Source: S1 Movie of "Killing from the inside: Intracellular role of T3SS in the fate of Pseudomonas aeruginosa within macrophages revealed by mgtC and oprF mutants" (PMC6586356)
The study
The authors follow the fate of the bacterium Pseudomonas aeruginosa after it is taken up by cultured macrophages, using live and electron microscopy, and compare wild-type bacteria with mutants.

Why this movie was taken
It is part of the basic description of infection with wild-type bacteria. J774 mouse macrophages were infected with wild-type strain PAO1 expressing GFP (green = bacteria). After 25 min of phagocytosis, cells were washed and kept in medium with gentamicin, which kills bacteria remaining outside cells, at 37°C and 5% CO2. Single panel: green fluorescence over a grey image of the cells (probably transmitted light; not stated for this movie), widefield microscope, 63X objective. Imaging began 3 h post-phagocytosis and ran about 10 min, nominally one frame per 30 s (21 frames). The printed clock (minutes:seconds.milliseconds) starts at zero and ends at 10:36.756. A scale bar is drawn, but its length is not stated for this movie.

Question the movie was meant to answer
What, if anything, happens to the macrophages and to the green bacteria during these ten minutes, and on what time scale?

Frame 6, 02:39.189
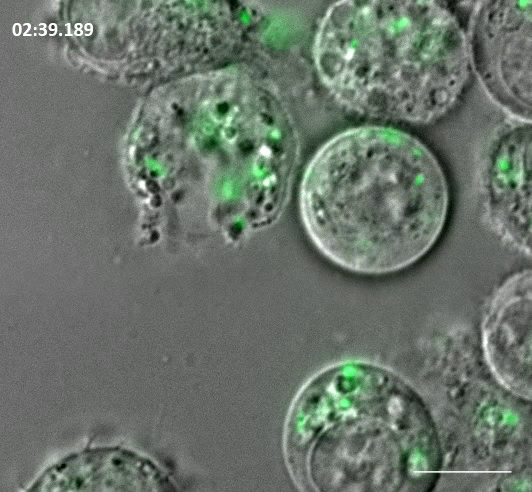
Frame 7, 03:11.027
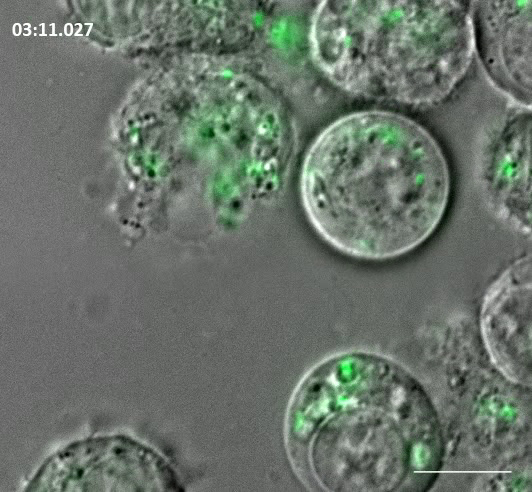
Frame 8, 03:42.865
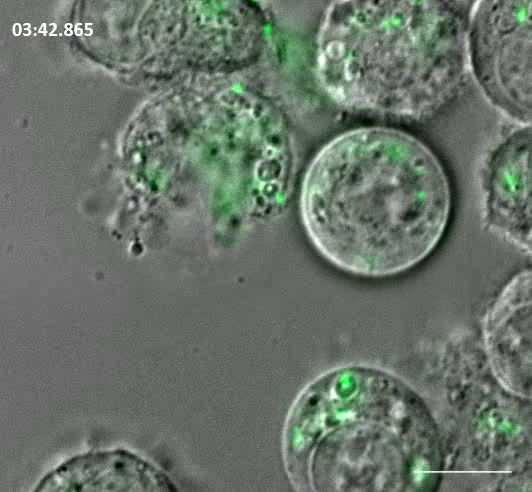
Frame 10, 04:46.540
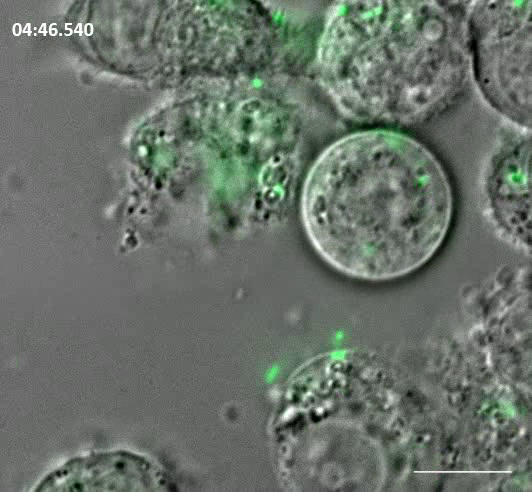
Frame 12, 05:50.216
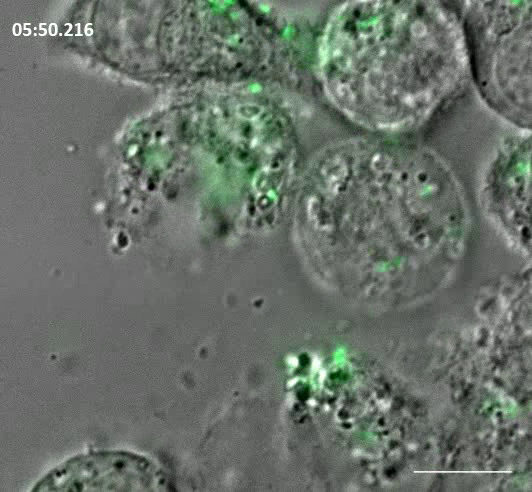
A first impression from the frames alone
Two adjacent, similar-looking infected spheres fail in different ways. Seen: the first cell goes from tight sphere to open, irregular remnant between 02:07 and 02:39. Its neighbour becomes a pale, round ghost about a fifth wider between 05:18 and 05:50 and keeps a closed-looking envelope. Inference: one membrane probably tore widely while the other became leaky without wide tearing, which could reflect different pore sizes, membrane reserve, cortex attachment, or different killing routes (inflammasome pores versus bacterial damage). With one cell of each kind and 32 s sampling, the first cell could also have passed through a brief ghost stage unseen.

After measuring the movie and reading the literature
Neighbouring infected macrophages leave different-looking corpses
Two infected macrophages side by side end as different shapes, one an open crescent and one a round pale ghost, but both outlines are about equally wide in the first frame after lysis, so the movie does not show that they died in different ways.

The movie cannot decide whether these macrophages failed in different ways. That needs second-scale imaging with a membrane dye and a leak marker, and mutants for the killing route, none of which is available. My own rim-continuity score could not tell the 'open' cell from the 'closed' one.

What is seen is real. Two round infected neighbours lyse. The first loses its rim between frames 5 and 6 and becomes a notched crescent to the end. The second loses its rim between frames 11 and 12 and becomes a pale round ghost. The 11-13 px field jump at frame 6 does not explain this.

The contrast is smaller than it looks. The ghost's fitted radius is 88 px against 76 before, so 'a fifth wider' is fair for one frame; two frames later it is 78 px (95% range 70-84), and its smooth outline is mostly gone by frames 17-20. The crescent's surviving rim at frame 6 also fits 89 px (86-92), from 76.5. A third cell shows a faint arc about 12 px further out at frame 10 and an open wreck at frame 11.

Several results go the other way. Of five lyses in the field, widening is fitted in two, suggested in one and not shown in two. The third cell's circle fit is unconstrained. The right-edge cell goes from a rough rim to a lobed remnant with no ghost stage. No closed stage was seen in the first cell, and the second stays roundish for almost five minutes. The first cell also grew about 4% before lysis.

I still favour one sequence with variable opening, at about 55%, over two physical failure modes at about 30%. That is inference; tearing, leak, pore size, membrane reserve and killing route are untested. The notch in the first cell is not shown to be empty, and widening in projection may be slumping rather than volume.

The source pictures both shapes without comment: a crescent beside a rounded remnant in Fig 1, and a ghost at 2.5 h that is a faint open remnant at 3 h in S1 Fig. Figs 3, 6 and 7 and S7 count lysed cells without sorting them. The nearest paper, PMC6294780, already reports rounding, swelling, rupture and contraction in pyroptotic macrophages. What is left is a possible difference in timing, in two cells. This is a real but ordinary difference, with one cell of each kind.

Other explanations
(1) Physically different failures, wide tear in A versus leak without tear in B: about 30%. For: persistent notch in A, roundish corpse in B, no ghost stage seen in A or F. Against: equal first-frame widening in A and B; C goes from arc to wreck; notch may hold pale material; n = 1 each. Untested: tearing and leak. 
(2) Different killing routes, inflammasome pores versus bacterial damage: about 5%. For: the source leaves the pathway open. Against: nothing in the movie separates routes. Untested entirely. 
(3) Focus or geometry as the whole explanation (same corpse in different planes, or an out-of-focus nucleus in A's notch): about 10%; likely a contributor. For: pale dome in the notch, single widefield plane. Against: ragged ends beside the notch persist from frame 6 to 21. 
Caution for all: widening in projection is not a volume measurement, since a sphere slumping onto the glass also broadens.

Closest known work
Nearest: PMC6294780 (opened). Single-cell imaging of pyroptotic mouse macrophages: rounding, swelling by up to 50% in volume, rupture, contraction after lysis. Same: rounding, widening, contraction. Different: defined inflammasome triggers, confocal volumes and dye; their swelling is gradual and starts about 13 min before rupture. Left as new: only that A and B widen mostly within the 32-s lysis interval and that open and round corpses occur side by side in bacteria-laden J774 cells, the second already pictured in Fig 1 of the source. 
PMC5682879 (opened): swelling and lysis are separable in pyroptotic macrophages; trigger not whole bacteria. 
PMC10611922 (opened): pyroptotic RAW cells release proteins but keep organelles; resembles B. 
PMC9754625 (opened): NINJ1 loss or glycine leaves ballooned macrophages; by intervention, not between untreated neighbours. 
Not opened, abstracts only: PMC11695261, PMC11984736.

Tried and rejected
Off-centre edge fit failed on intact cells, redone with better seeds. Automatic rim tracing in ghosts locked onto organelles. Rim-continuity score did not separate A from B. Green loss as a sign of tearing: fading is continuous and C's dip at frame 10 partly recovers. Circle fit for C: unconstrained, not used; only its edge shift is. E and F as repeats of widening: not shown. Stage jump as cause of A's change: neighbours stay intact. Searches listed no paper on open and ghost-like corpses side by side in infected macrophages; they cover titles and abstracts of open papers only.

